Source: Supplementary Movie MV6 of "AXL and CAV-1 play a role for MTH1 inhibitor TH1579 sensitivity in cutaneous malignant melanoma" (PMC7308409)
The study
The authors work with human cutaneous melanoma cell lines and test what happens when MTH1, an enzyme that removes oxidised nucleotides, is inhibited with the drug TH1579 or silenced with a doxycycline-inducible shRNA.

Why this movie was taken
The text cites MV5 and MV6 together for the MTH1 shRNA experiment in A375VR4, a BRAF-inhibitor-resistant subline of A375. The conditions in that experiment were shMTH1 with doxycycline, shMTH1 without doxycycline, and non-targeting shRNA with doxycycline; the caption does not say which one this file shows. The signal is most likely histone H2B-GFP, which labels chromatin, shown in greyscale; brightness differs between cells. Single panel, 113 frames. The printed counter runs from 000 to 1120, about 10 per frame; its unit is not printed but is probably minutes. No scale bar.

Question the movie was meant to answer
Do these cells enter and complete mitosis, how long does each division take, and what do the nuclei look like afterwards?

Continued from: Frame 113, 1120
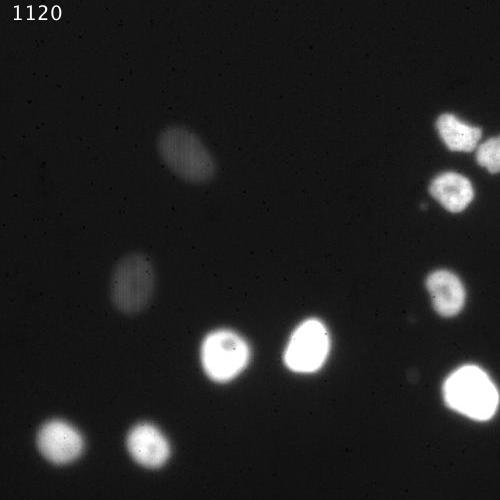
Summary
These A375VR4 melanoma cells, followed by chromatin probably labelled with H2B-GFP, crawl in interphase until about 490. Three then divide. A large dim nucleus and the left cell of the lower-left pair show clearly condensed chromosomes by 500. The lower-left cell forms a plate by 520 and separates its chromosomes by 530; the dim cell separates by 550. A third cell, at the right, has condensed chromosomes by 610, an edge-on plate by 630–640 and separates by 660. Condensation packs chromosomes for transport, and anaphase shows that each spindle satisfied its checkpoint.

Afterwards chromatin spreads as nuclei rebuild. The dim daughters are smooth by 640, move far apart until about 820, then come partly back. The lower-left daughters stay close at first, then become smooth ovals and separate clearly after 840. The third pair stays mildly irregular and close together through 1120. Five other nuclei still in view never divide, and another dim nucleus leaves early. MTH1 removes oxidised nucleotides, but its level is not visible here.

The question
The movie partly answers it. Three cells enter mitosis and separate their chromosomes about 30–50 counter units after clearly condensed chromosomes appear (500–550 and 610–660). The unit is very probably minutes, because MV1 and MV4 print an hours-and-minutes clock advancing ten minutes per frame. There is no prolonged arrest, although sampling every 10 units makes the timing coarse. The companion movie MV5 looks alike in this respect: at least eight cells there pass from condensed chromosomes to separation in about 20–50 units. MV4, by contrast, shows condensed cells held for hours.

Separation of the daughters strongly favours completed cytokinesis in the dim pair and makes it likely in the lower-left pair (890, 1120); it remains unproven in the third pair without a membrane marker. Two pairs end with smooth oval nuclei, while the third has notched or bent nuclei (840, 1120). Other work links MTH1 depletion to mitotic delay and lagging chromosomes [PMC11127983], whereas the related drug TH588 prolonged mitosis independently of MTH1 [PMC6789014]. Three divisions, with the conditions of MV5 and MV6 unidentified, cannot show an effect of MTH1 loss.

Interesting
1. The third cell's daughters stay irregular for about 460 units after an apparently clean anaphase. Its nucleus carried a small body beforehand (200), and outlying chromosomes appeared during congression. Mild segregation errors or faulty envelope reassembly could explain this, but so could ordinary variation, since notched nuclei are common in MV5. Irregularity is fairly certain, mild until the upper daughter bends after 1070; the cause is a guess. Lamin, centromere and DNA-damage markers, with confocal imaging, would test it.

2. Faint specks accompany the two possible sisters throughout, each staying with its own nucleus as they part. They could be micronuclei left by an earlier faulty division, or attached debris. I am fairly sure the cells carry them, but unsure what they are. DNA, lamin and cGAS staining, with a membrane marker, would help.

3. The lower-left interphase cell's nucleolus-like spot changes position repeatedly: upper left before the divisions, upper right by 570 as the daughters press against it, lower right at 770 and upper right again by 840. This is probably nuclear rotation driven by the cytoskeleton. Confidence is moderate, because rolling or nucleolar movement could look similar. Three-dimensional imaging with a nucleolar marker, plus dynein or microtubule inhibition, would test this.

